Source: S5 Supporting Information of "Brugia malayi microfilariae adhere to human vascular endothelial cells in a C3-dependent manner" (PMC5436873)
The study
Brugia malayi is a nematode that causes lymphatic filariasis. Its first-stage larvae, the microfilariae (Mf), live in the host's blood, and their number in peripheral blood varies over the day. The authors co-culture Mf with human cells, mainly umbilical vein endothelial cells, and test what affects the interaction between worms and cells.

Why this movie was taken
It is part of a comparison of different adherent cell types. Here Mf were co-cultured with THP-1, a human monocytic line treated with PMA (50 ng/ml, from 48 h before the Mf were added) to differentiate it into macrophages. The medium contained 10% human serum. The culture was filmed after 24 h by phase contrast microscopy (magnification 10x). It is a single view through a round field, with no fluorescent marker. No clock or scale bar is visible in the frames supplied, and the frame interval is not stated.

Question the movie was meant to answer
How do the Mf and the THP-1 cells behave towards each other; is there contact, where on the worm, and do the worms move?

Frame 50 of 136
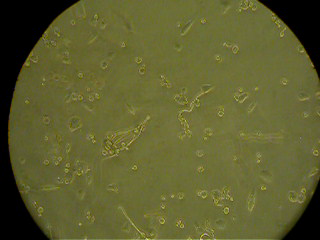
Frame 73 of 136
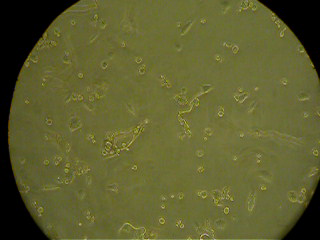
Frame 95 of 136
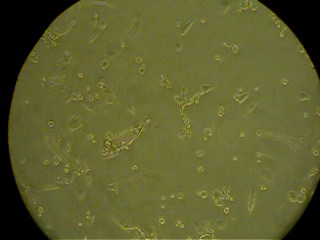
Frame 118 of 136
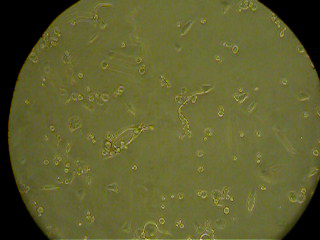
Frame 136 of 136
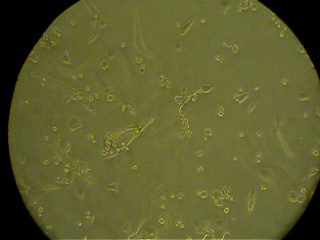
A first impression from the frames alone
Held-then-released cycles in the kinked worm, with wider excursions after frame 90. Seen in the kymograph: the arm makes small waves to about frame 50, shifts on average toward the cluster with a dip near frame 72, lies flat at about frames 82-89, then jumps away within about one frame. Afterwards its swings are clearly larger, and a second plateau (about 114-122) also ends in a quick departure followed by a slower return. Static cell bands stay continuous, so the stage did not move. Inference: the arm may stick to the cluster until muscle force exceeds adhesion, giving a stick-slip rhythm in place of a smooth undulation. If real, worm motion could report the strength and lifetime of macrophage adhesion. Changing motor activity of the larva is the main alternative, and a recording cut at frame 89-90 would also leave static cells unshifted.

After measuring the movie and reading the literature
A tethered worm stills, then moves more freely
One filarial larva held near both ends among human macrophage-like cells goes almost still for a few frames, then its middle shifts within about three frames and it moves more for the rest of the clip; this is seen once, not as a repeating stick-and-release rhythm, and its cause is untested.

One event in one worm is kept: a short stillness, then a sudden shift. The proposed repeat failed, so the count is 1 of 2 proposed cycles, and the tests that would show cause (labelled membranes, adhesion block, cell-free tethered worms, more THP-1 worms) cannot be run here.

The worm is a bent line, its upper end at a dark triangular cell, its lower end in a small cell group, with a kink between a bare upper arm and a cell-coated lower arm. The upper arm drifts towards the neighbouring cluster and nearly stops: 0.28 px per frame at 82-89, against 0.56-0.79 earlier. Between frames 89 and 92 it swings away by about 8 px, and motion energy stays higher (9.8 against 6.6).

It is unlikely to be a splice. Excluding this worm, moving regions correlate across 89-90 (0.494) as well as usual (median 0.449), while a five-frame skip gives 0.191. One worm leaving the lower edge has a low value. Two other regions change activity slightly near the same frame, in opposite directions; this is unexplained.

The cluster stick-slip reading is not supported. The kink and lower arm shift at the same moment and remain displaced by about 4 and 2.5 px. The supposed second hold is active bending apart from frames 118-122. Quick departure with slow return does not repeat. A single brief stick to the cluster is not excluded.

Two ordinary causes remain. The worm may have paused and then moved strongly: stillness included the kink, and one of four HUVEC-tethered worms in S1 has clear slow phases, though it never fully stops. Or a minor attachment gave way, which fits the lasting displacement. Against this, a similar shift at 43-49 reversed, no detaching cell is seen, and the lower-arm step is borderline under the strict test (p=0.057). Against a pause alone, lower-arm energy did not fall. The wider amplitude by itself is unexceptional (p=0.47); the rise in motion energy is not (p=0.006).

The source paper describes this movie as side-to-side movement of worms adhering to THP-1, with THP-1 cells on their surface, and plots no THP-1 data. Leukocyte attachment and irregular bending of these larvae are known. What is left as new is one quiet-to-active transition, cause untested, in a low-resolution clip of unknown frame interval.

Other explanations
1. Stick-slip on the neighbouring cluster (reader's idea). For: arm touches or overlaps the cluster while still, then leaves suddenly; cluster x shift +0.22 px during the hold. Against: 1 true hold of 2 proposed; kink and lower arm shift at the same moment; later overlap without hold; cluster shift sub-pixel and contaminated by overlap. Repeating rhythm under 5%; a single transient stick to this cluster about 10-15%. Untested at this resolution.
2. Release of a minor attachment near the kink or lower arm: about 30%, inside the best explanation. For and against as given there.
3. Motor pause then burst: about 50%, inside the best explanation. For and against as given there.
4. Cut, stage movement, codec or collision: under 5%. Against: continuity with a lag-5 positive control, visible swimmers continuous, static registration, no striking swimmer seen. For: small simultaneous activity changes in two other regions.

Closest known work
Nearest: PMC5436873 (source, opened in passages): same movie, same adhesion and side-to-side movement; left as new is only one worm's quiet-to-active transition at frame 90. PMC5234842 (opened in passages): human PMNs and monocytes attach to and kill B. malayi Mf, and Mf are tethered by DNA nets; scored per worm, not as hold and release of a body segment. PMC11902130 (opened in passages): eosinophil traps and granule proteins slow L. sigmodontis Mf, scores include slow discontinuous movement; different cells and species. PMC11161659 (opened in passages): free B. malayi Mf bend irregularly, so uneven excursions need no macrophage; not tethered. PMC3510151 and PMC4183501: seen in search only. Seven searches found no stick-slip measurement for cell-bound microfilariae.

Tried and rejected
Cut at 89/90: tested with block z-scores and again by lag correlation with a lag-5 positive control; not supported. Swimmer collision: none seen. Second plateau as hold, and fast-out/slow-back asymmetry: failed. Pause-then-jump block detector: recovers frame 90 in the main movie but its S1 (238) and S6 (38) counts include worms leaving blocks, so not used. S1 bottom-right rise near frame 126: the worm comes into focus, not counted. Cluster pulled by the arm: sub-pixel, overlap-contaminated; its largest apparent shift, near 117, also coincides with arm overlap. Rider tracking jumps to a false match at 44-45 and 92; midline poor at frames 1 and 136.

